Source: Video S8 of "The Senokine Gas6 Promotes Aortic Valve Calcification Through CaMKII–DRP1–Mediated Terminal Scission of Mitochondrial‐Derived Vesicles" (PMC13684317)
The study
The authors use human aortic valve tissue, cultured primary human valvular interstitial cells (hVICs) and mice to study calcific aortic valve disease. They ask whether the secreted protein Gas6 affects mitochondria and the small vesicles derived from them (mitochondrial-derived vesicles, MDVs).

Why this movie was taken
It shows live hVICs cultured in pro-osteogenic medium and transduced with an adenovirus that overexpresses Gas6 (AdGas6). It is paired with a movie of the same kind of cells also given Mdivi-1, used as an inhibitor of the fission protein DRP1. Mitochondria are stained with the live dye PKmito Deep Red, shown here in cyan on black; it is the only marker. The paper calls ring-like mitochondria with a hollow centre "donut-shaped". Single panel, time-lapse confocal microscopy, one frame every 25 s, printed clock 0 to 450 s (19 frames). Scale bar 1 µm. It is not stated whether each frame is a single plane or a projection.

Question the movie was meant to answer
How do the mitochondria in these cells behave over several minutes, in shape and in relation to any small vesicles?

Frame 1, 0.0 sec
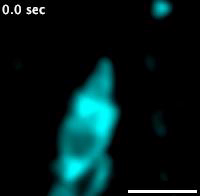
Valvular interstitial cells maintain the aortic valve's matrix, and pro-osteogenic medium pushes them toward the mineral-forming state of calcific disease. Their mitochondria constantly fuse, divide and move along the cytoskeleton, and can bud off MDVs that carry selected, often oxidised, cargo to lysosomes or other destinations. In other cells, DRP1 drives division and contributes to some MDV release. This movie asks how mitochondria behave when Gas6 is overexpressed; the Mdivi-1 movie probes DRP1's part.

At the start, one mitochondrion or a tight cluster, about 0.9 µm across, curves around a hollow roughly 0.4 µm wide, the donut form. In other systems donuts arise under stress, when a mitochondrion's ends fuse or it swells and curls, but maturing osteoblasts also form them, often by opening a hole in a globular mitochondrion, and these shed MDVs (PMC11371665). The hollow retains some PKmito signal, probably blur from membrane above or below, so a cup or flattened disc is also possible. The strongest dye lies on either side of the hollow, suggesting denser inner membrane or overlapping parts. One end tapers to a blunt tip; the other forks into two limbs that leave the field.

A separate body about 0.3 µm wide lies beyond the tip. It could be an MDV enlarged by blur, a small mitochondrial fragment or a tubule seen end-on; one frame cannot show its origin.

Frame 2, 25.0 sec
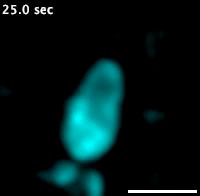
The mitochondrion has rounded into a smooth, closed ovoid about 1.5 µm long and 0.8 µm wide, and it now looks separate from the two limbs at its base. A narrow dark gap, with at most faint signal across it, lies where they joined, and one limb now shows as a body about 0.35 µm wide with a pointed tail. Fission could do this within 25 s, and a tubule freed from its neighbours' pull would tend to round up. But no constriction was caught, so touching neighbours sliding apart or a link leaving focus fits equally well; the earlier "fork" may have been overlap.

The tapered tip has broadened and now encloses a dim hollow about 0.8 µm from where the first one lay, while the strongest PKmito signal sits at the opposite end. The organelle probably rolled or its membranes rearranged, so this need not be the same hollow; that favours a flexible cup or folded disc over a rigid ring.

The small body beyond the tip has gone from view, having left the field or focus, so its origin stays unknown.

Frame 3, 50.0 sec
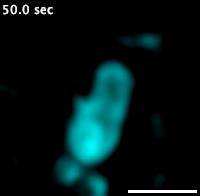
The mitochondrion is resolving into two parts, which suggests a folded tubule or two closely packed mitochondria rather than the single smooth ovoid I described at 25 s. A paler loop about 0.55 µm wide now surrounds the narrowed hollow, and a compact, strongly stained limb lies beside its lower half. A second dim patch between them fits a hairpin whose arms are separating, probably as motors or the cytoskeleton pull on the membranes.

Where the limb ends, a small shoulder juts from the flank. It could be the tubule's free end or the start of an MDV bud; no neck or release is visible.

At the base, the tailed body has rounded up and again abuts the mitochondrion, with faint signal between them. This leaves the earlier fission reading unsettled, since contact without fusion looks the same.

Beyond the loop, a slender body about 0.6 µm long has appeared where there was only a faint smear. It probably moved into focus; nothing shows it budding from the loop.

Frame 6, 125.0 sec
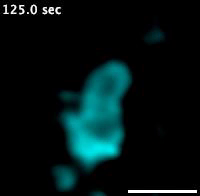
The mitochondrion is now sending out fine membrane extensions, the first plausible MDV-like structures here. At 75 s a dim strand appeared to join its basal corner to one of the neighbouring limbs. By 100 s a thin stalk about 0.3 µm long, ending in a small bulb, reached from that corner, now strongly stained, and the limb had withdrawn. The stalk may be a new outgrowth or the remnant of a stretched link. Its bulb is gone by 125 s, so it could have pinched off and left focus, or been pulled back; no release was caught. A second, fainter finger of similar length now lies at the opposite flank. Both carry PKmito signal, so they probably contain inner membrane or matrix. In other cells, the kinesin KIF5B extends and retracts similar thin tubules (PMC7478960), and tension can detach such tails (PMC10998583), so these need not be MDVs.

The two arms did not separate as my hairpin reading predicted. The dense limb instead became a basal U around a second hollow, while the first persists, suggesting a twisted loop or cup viewed at changing angles. The round neighbour has drawn away across a dark gap, favouring earlier contact without fusion.

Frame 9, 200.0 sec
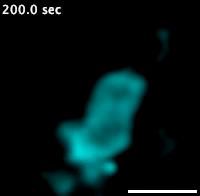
The mitochondrion now shows its most convincing MDV-like budding sequence. Its densely stained basal corner drew out into a point by 150 s and rounded into a knob about 0.2 µm wide by 175 s. By 200 s the knob is a distinct bead, separated from that corner by a dim gap. It retains strong PKmito signal, so it probably took inner membrane or matrix with it, and its true size may be smaller because blur sets a lower limit. Release is not certain, because the bead still touches the neighbouring basal stalk and could be the tip of a bent tubule. DRP1 could drive such a cut, but it is not labelled.

The stalk itself lengthened by 175 s, then broadened. The flank projection stretched into a finger and shortened to a blunt lobe, so these membranes extend and retract within 25–50 s, as expected of pulled tubules. The faint finger seen at 125 s is gone. Both hollows persist while the body widens, so budding here leaves the looped or cupped body intact.

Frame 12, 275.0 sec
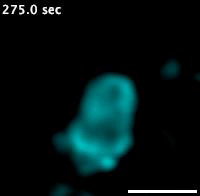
The bead that seemed to be budding stays with its parent mitochondrion, so the case for a released MDV weakens. At 225 s, with the neighbouring stalk shortened, a dark notch sets the bead off from the basal corner, but its other side still joins the basal rim through signal about two-thirds as bright as the bead. It is still about 0.2 µm wide. By 250 s it is lost as a separate body, and a strongly stained spot lies on the basal rim where it had been. By 275 s a bead projects there again. If it is the same one, a short neck could be letting it swing or be reeled in; a free MDV pressed against the rim, or overlapping it in depth, could look similar.

At 250 s a thin bridge joins the base to the neighbouring mitochondria, but by 275 s it has given way to a dim lobe and a dark gap. Such brief contact, without lasting union, fits touching or a fleeting link. The flank lobe extends again, then becomes a dim bulb on a narrower neck, still attached. The waist seen at 250 s relaxes without division, and both hollows persist. A dim body beyond the distal loop, probably the slender one, has come nearer.

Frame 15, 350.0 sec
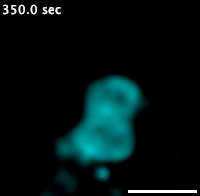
The mitochondrion now gives its best evidence for releasing an MDV-like vesicle, which partly revives the case I weakened at 275 s. The bead stays pressed to the basal rim through 300 s, hangs at 325 s by a narrow link about half as bright as itself, then lies across a gap of about 0.1 µm at 350 s, where signal falls to about a sixth of the bead's. This order fits a neck thinning and perhaps being cut, with DRP1 a possible but unlabelled cutter. An unresolved tether remains possible: in the paired Mdivi-1 movie, apparently the same bodies sit beyond wider, fully dark gaps and then rejoin. The bead keeps PKmito signal, though weaker, so it probably carries inner membrane or matrix; loss of focus could explain the dimming.

The parent's basal lobe has retracted, while its flank bulb remains on a neck, linked at 325 s by a dim strand to a neighbour. The waist narrows to about 0.6 µm at 300 s and widens to 0.7 µm by 350 s without division. A fine point grows from the distal loop toward the slender body, which comes within about 0.25 µm at 325 s and then disappears, so any link is unproven. Another small body shows beside the opposite flank at 325 s only, so bodies here can come and go without budding.

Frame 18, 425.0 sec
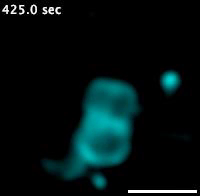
A second, larger body now parts from the mitochondrion's distal loop, but it may have arrived from elsewhere. A strongly stained body about 0.25 µm wide sits on the loop's shoulder at 375 s, and by 400 s it lies across a clear gap of about 0.35 µm. It then barely moves, which fits a brief motor-driven pull. No neck was caught, no such bulge existed at 350 s, and it stains more strongly than the rim did there. The slender body had been nearing this shoulder until 325 s, so that body or another small mitochondrion could have entered focus, touched and left. MDVs are usually 70–150 nm wide (PMC9189329), though blur enlarges them here.

The basal bead moves farther off: at 400 s its gap reaches about 0.2 µm with no signal left in it, the clearest separation so far, which strengthens the release reading. By 425 s the gap has narrowed and a trace of signal returns, so docking or an unresolved tether stays possible.

At 375 s a thin thread links the flank projection to the dim neighbour. By 400 s a bent tubule about 0.6 µm long extends from the basal corner, and it persists at 425 s, so the two may have joined, though contact alone could look the same.

A dense band, clear from 375 s and strongest at 400 s, divides the two hollows, probably the abutting walls of two loops. The waist stays open without division.

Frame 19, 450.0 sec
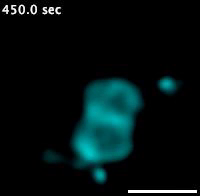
The bent tubule at the basal corner is coming apart. It has thinned to a faint thread between a dim outer bulb and a short stub on the parent mitochondrion. This could be division or another MDV-like release, or the link to the neighbour proposed at 425 s being stretched or undone. Part of the tubule leaving focus would look the same.

The basal bead has moved back toward the parent's rim by nearly 0.1 µm, and signal between them has risen to about a third of the bead's. That weakens the release reading and favours a tether or docking, although blur could fill so narrow a gap. The larger body beyond the distal loop stays separate, shifting under 0.1 µm and dimming by about a quarter, perhaps as it leaves focus.

Both hollows and their dividing band persist. Over 450 s the looped or cupped mitochondrion repeatedly extended and retracted its membranes without dividing between its loops, but no vesicle release is proven.

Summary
Mitochondria continually remodel through fusion, fission and pulling by motors, and can shed MDVs carrying selected cargo. Here, one PKmito-stained mitochondrion, or a tight cluster, in a Gas6-overexpressing valvular interstitial cell stays looped or cupped throughout. It starts with one obvious hollow and a tapered tip (0 s), rounds up and loses visible connection to its neighbours (25 s), then forms a distal loop (50 s). By 125 s it has two hollows, divided by a dense band from about 375 s. Its waist narrows (300 s) and relaxes (350 s) without division.

Fine projections extend and retract within 25–50 s, probably pulled by motors, and some touch or briefly link with neighbours (75, 250, 375–425 s). The basal corner forms a knob (175 s), then a bead about 0.2 µm wide (200 s) that stays joined to the base at 225 s. The bead hangs by a fainter link (325 s), lies across a gap (350 s) that is fully dark at 400 s, and nearly touches again at 450 s. A larger body appears at the distal loop (375 s) and separates (400 s). A basal tubule thins to a thread (450 s).

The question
The movie answers partly. It clearly shows a donut-like mitochondrion that keeps its hollow form for minutes while its edges remodel (0, 50, 200, 450 s), although a cup or folded disc is possible. It supports, but does not prove, MDV-like budding: knob to bead at 175–200 s, then link to gap at 325–400 s, is the best sequence. The return of signal at 450 s leaves a tether or docking open. The gap itself is weak evidence: in the paper's Mdivi-1 and Gas6-knockdown movies, apparently the same bodies lie beyond dark gaps of about 0.3–0.5 µm and later rejoin. In the control-siRNA movie, a bud is clear of its donut by 100 s and out of view by 150 s; this bead stays close by. The body separating at 375–400 s may simply have arrived from elsewhere. One field with no MDV cargo marker cannot identify MDVs, and single examples cannot assign the behaviour to Gas6 or DRP1.

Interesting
1. One obvious hollow becomes two, with a dense band between them. The mitochondrion may fold or fuse with itself, or two loops may press together. The change is clear, but its cause is uncertain, since rolling could reveal a second hollow. Fast 3D super-resolution imaging, with photoactivated matrix GFP to test continuity, would separate these.

2. The basal bead lingers within about 0.2 µm of its parent and moves back toward its rim at 450 s. A membrane tether, or shared contact with ER or a lysosome, could hold it. Confidence is moderate for the lingering and low for the cause. Outer-membrane, ER and lysosome labels, then correlative electron microscopy, would test it.

3. Several projections and the bead arise at or near the strongly stained basal corner. Dense cristae or higher potential there might mark a budding site, but overlapping membrane could also stain strongly. Confidence is low. Labelling cristae, nucleoids, DRP1 and microtubules, with a potential-independent matrix marker, would test this.

